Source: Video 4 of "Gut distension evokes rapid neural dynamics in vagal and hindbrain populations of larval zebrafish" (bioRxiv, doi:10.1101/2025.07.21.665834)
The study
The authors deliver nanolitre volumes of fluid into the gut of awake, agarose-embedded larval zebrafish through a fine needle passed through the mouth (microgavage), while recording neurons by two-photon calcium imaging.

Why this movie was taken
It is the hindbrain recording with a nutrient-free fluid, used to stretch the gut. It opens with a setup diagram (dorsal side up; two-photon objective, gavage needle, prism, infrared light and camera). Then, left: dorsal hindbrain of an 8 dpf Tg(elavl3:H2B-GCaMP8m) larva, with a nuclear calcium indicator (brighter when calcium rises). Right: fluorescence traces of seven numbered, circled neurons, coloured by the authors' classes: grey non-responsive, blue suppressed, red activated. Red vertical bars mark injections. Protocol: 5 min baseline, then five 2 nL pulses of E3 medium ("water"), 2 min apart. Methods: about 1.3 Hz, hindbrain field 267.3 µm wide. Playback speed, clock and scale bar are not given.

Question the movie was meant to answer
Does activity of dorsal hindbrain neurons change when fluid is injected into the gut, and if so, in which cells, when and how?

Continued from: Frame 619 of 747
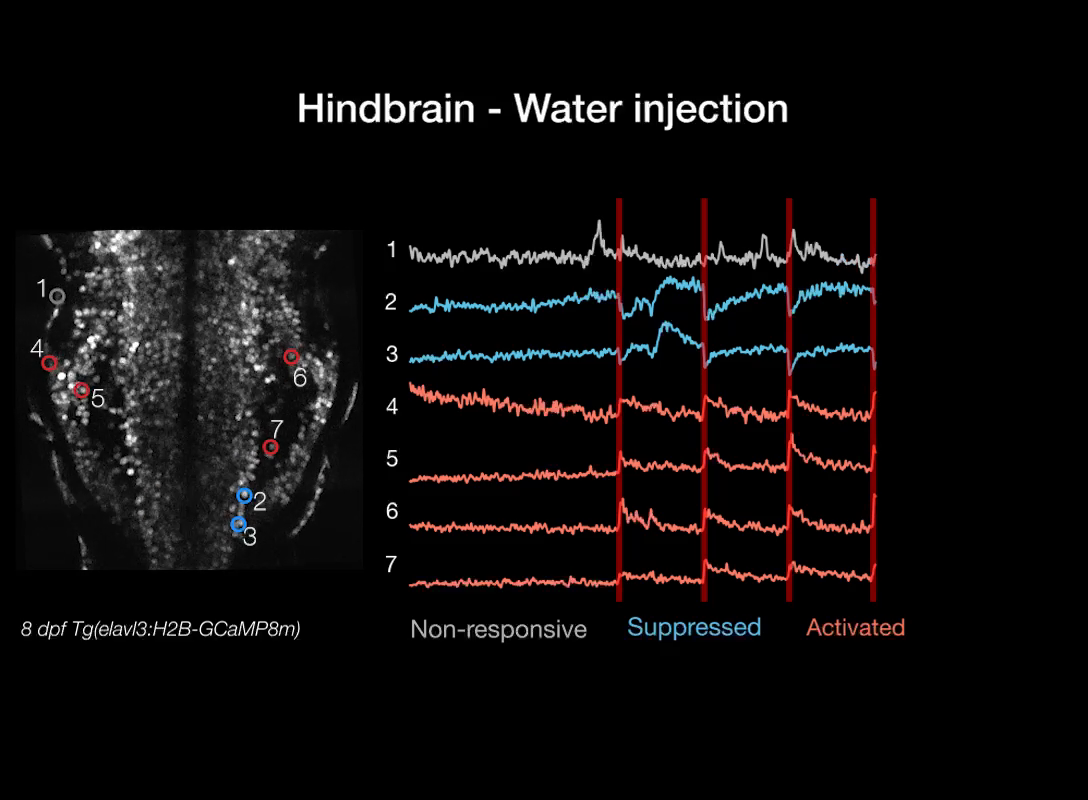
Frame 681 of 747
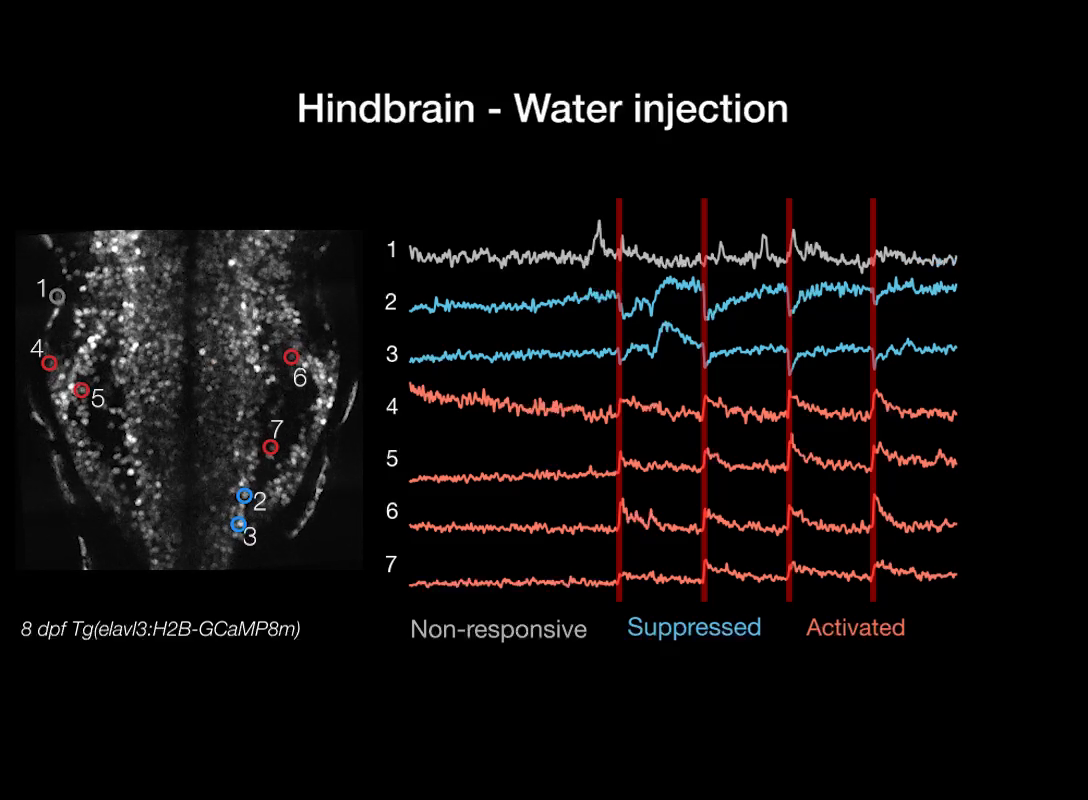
The hindbrain settles from the fourth pulse over about two minutes, and excitation and suppression now part ways. Neurons 4 and 6 make their largest responses yet, 6 decaying to baseline within a minute, but neuron 2 makes its smallest drop and regains its plateau in about 20 to 30 seconds. Neuron 2's drops have shrunk since pulse two, and 3's is shallower than at pulse three. Inhibition onto these cells may be adapting, or may not depend on the drive exciting neuron 6. However, the brain around 2 and 3 also slid only about half as far this time, so smaller displacement could explain both smaller drops.

Neuron 4's trace decays over about a minute, and 7 more slowly. Neuron 5 rises a second time soon after its first peak and has a small late bump, while 3 shows a modest bump about 50 seconds after the pulse. These unshared events could reflect local activity or gut movements.

Neuron 1 stays only slightly raised before settling, without a clear transient, so its event after pulse three was probably coincidental.

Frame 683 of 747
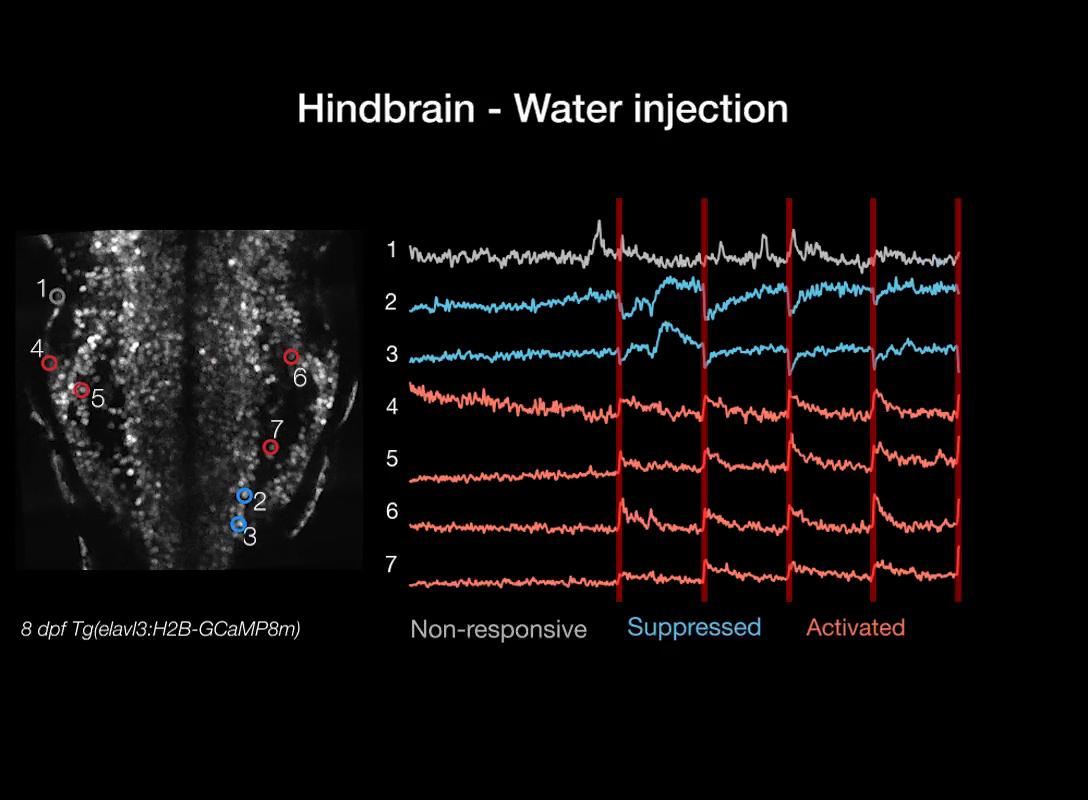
The fifth and last E3 pulse enters the gut, and the hindbrain gives its two-way response again: neurons 4 to 7 rise steeply while 3 plunges and 2 slips only slightly so far. Neuron 1 takes a small upward step within its usual fluctuation.

Neuron 7 already rises well above all its earlier peaks, while 4 to 6 are so far within or near their previous ranges. This cell may respond most when the gut is already full, though a stronger arousal or swallowing response could do the same.

Neuron 3 falls at least as far as at pulse four, close to its deepest drop, so its inhibition is not steadily adapting; that idea still fits neuron 2. The split between these close neighbours may mean separate inputs. It does not exclude movement, because the flanking tissue is starting to shift outward again and one slide can dim one nucleus more than its neighbour, and the drops remain fast for nuclear calcium.

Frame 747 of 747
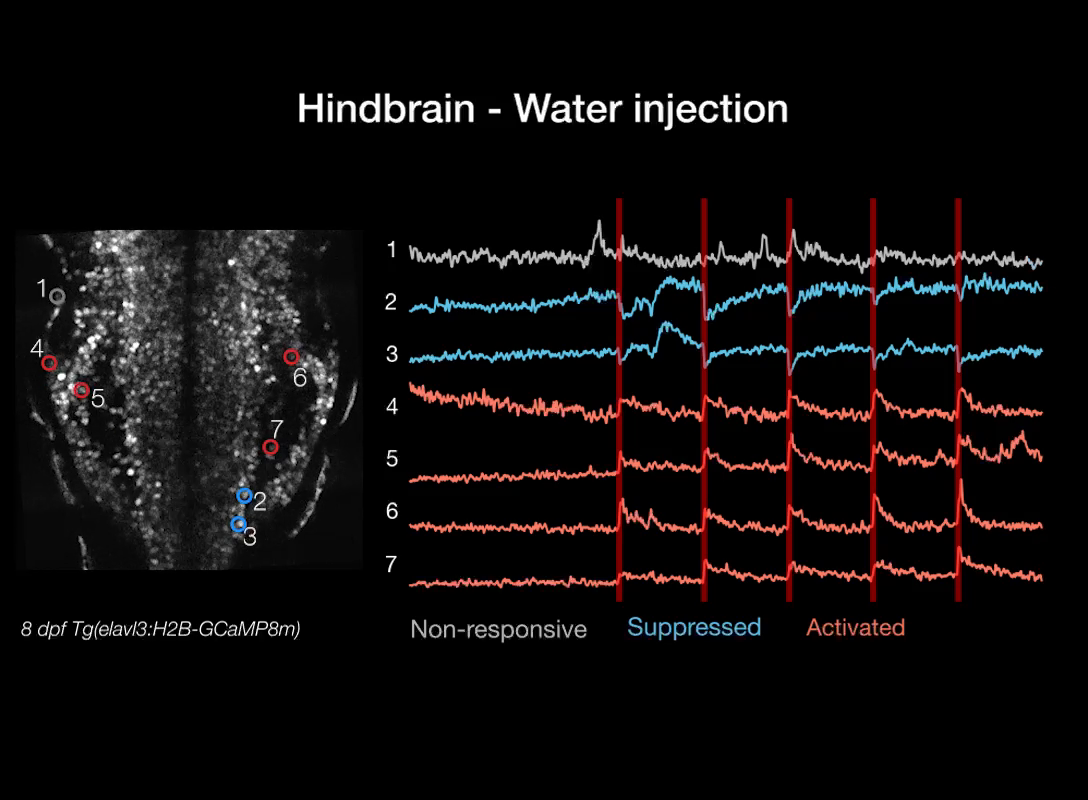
The hindbrain settles over about two minutes after the last pulse, each cell at its own pace. Neuron 6, which I had placed within or near its earlier range, goes on to its largest peak, then falls most of the way within about 20 seconds. Neurons 4 and 7 also peak at their highest, 7 fading over the whole interval and 4 over roughly a minute. Neuron 2 dips briefly and recovers within seconds, but 3 stays below baseline for about a minute, so its suppression may outlast the injection.

Neuron 5 climbs again to a peak about 90 seconds after the pulse, matching its injection responses. Few other nuclei join it, so it is probably local activity, or a gut contraction reaching few cells.

Overall, the traces of 4 to 7 rose and those of 2 and 3 fell at every pulse, while 1 followed no consistent pattern. Excitation by gut stretch through vagal afferents is plausible, and firmest for 5, whose surroundings barely moved. The tissue spread outward at every pulse, so movement is a real rival: the circles of 2 and 3 show brightening beside dimming, as sliding nuclei would, and neuron 4's nucleus does not brighten. If 2 and 3 are truly suppressed, local inhibition is one route, but the authors' companion movie marks suppressed cells in the vagal ganglion itself, so lost afferent drive is another. Mouth touch and low osmolarity remain untested, and seven chosen cells cannot show how common each class is.

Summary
Stretch of the larval gut is thought to excite vagal sensory neurons, whose axons reach the dorsal hindbrain, where local circuits can excite some cells and inhibit others. Only the hindbrain cell bodies are recorded here. Times follow the stated protocol, which the spacing of the injection marks matches.

During the baseline (0–5 min), neuron 4 drifts down, 2 climbs slowly, 5 creeps up and 1 fires a spontaneous transient. At the first pulse (about 5 min), 4 to 6 rise within seconds, 7 steps up slightly, and 2 and 3 drop. About 45 seconds later, without a marked injection, a burst of calcium spreads through nuclei on both sides, and then 2 and 3 overshoot.

Pulses at about 7, 9, 11 and 13 min repeat the two-way response. Activated cells usually decay over tens of seconds to two minutes, while suppressed cells recover within seconds to nearly two minutes. Neurons 4, 6 and 7 respond most to the last pulse, whereas 2 drops less and less after the second. Neuron 1 follows no consistent pattern. At every pulse the tissue flanking the brain also spreads outward by about 1.7–1.8 µm and relaxes over about a minute.

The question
The signals do change when fluid enters the gut, in both directions, but not all of the change can be called activity. The traces of 4 to 7, on both sides, rise at each pulse; those of 2 and 3, close neighbours toward the tapering end, fall. Frame 421 shows the state before injection, frames 423, 487, 553, 619 and 683 the onsets, and frame 747 all five responses and recoveries.

Activation is firmest for 5, whose nucleus brightens in tissue that barely moves. Neurons 6 and 7 brighten more than sideways sliding predicts, though a change of focus remains possible. Neuron 4's trace rises while its circled nucleus does not brighten. Suppression of 2 and 3 is least secure: the brain around them slides by up to about 1 µm, and brightening sits beside dimming within their circles.

The answer for the whole dorsal hindbrain is only partial. The traced cells were selected, and although many other nuclei change at each pulse, movement prevents a reliable map. Timing is limited by the nuclear indicator and slow sampling. Gut stretch as the cause is not isolated from mouth touch, swallowing, osmolarity or tissue movement.

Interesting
1. About 45 seconds after pulse one, some 50 of about 350 nuclei brighten and few dim, with no injection marked and hardly any tissue movement. Neuron 6 peaks again, 2 and 3 dip and then overshoot. The pattern does not resemble the injection response, so a swim attempt, arousal or gut contraction is more likely than a replay. That it is neural is fairly certain; its cause is not, because it happened once. Simultaneous tail and gut filming would test it.

2. Responses change differently with repetition: 4 and 6 grow toward the last pulses, 7 is largest at pulse five, 2's drops shrink, and 3's stay variable. Cells may encode accumulated volume, or inhibition onto 2 may adapt. But the brain around 2 and 3 also slides less at the last two pulses, so smaller drops may mean less movement. A calcium-insensitive nuclear marker, with varied pulse volume and measured gut width, would separate these.

3. Suppression need not be made in the hindbrain: the authors' companion movie labels suppressed neurons in the vagal ganglion during the same injections, so 2 and 3 could be losing afferent drive. Recording ganglion and hindbrain together, or blocking inhibition, would test it.

4. Neuron 5 stays above its starting level between pulses and peaks almost alone about 90 seconds after the last. It could signal retained fluid, but it was already creeping up before injection, so confidence is low. Withdrawing fluid, sham needle insertion and vagal ablation would help.

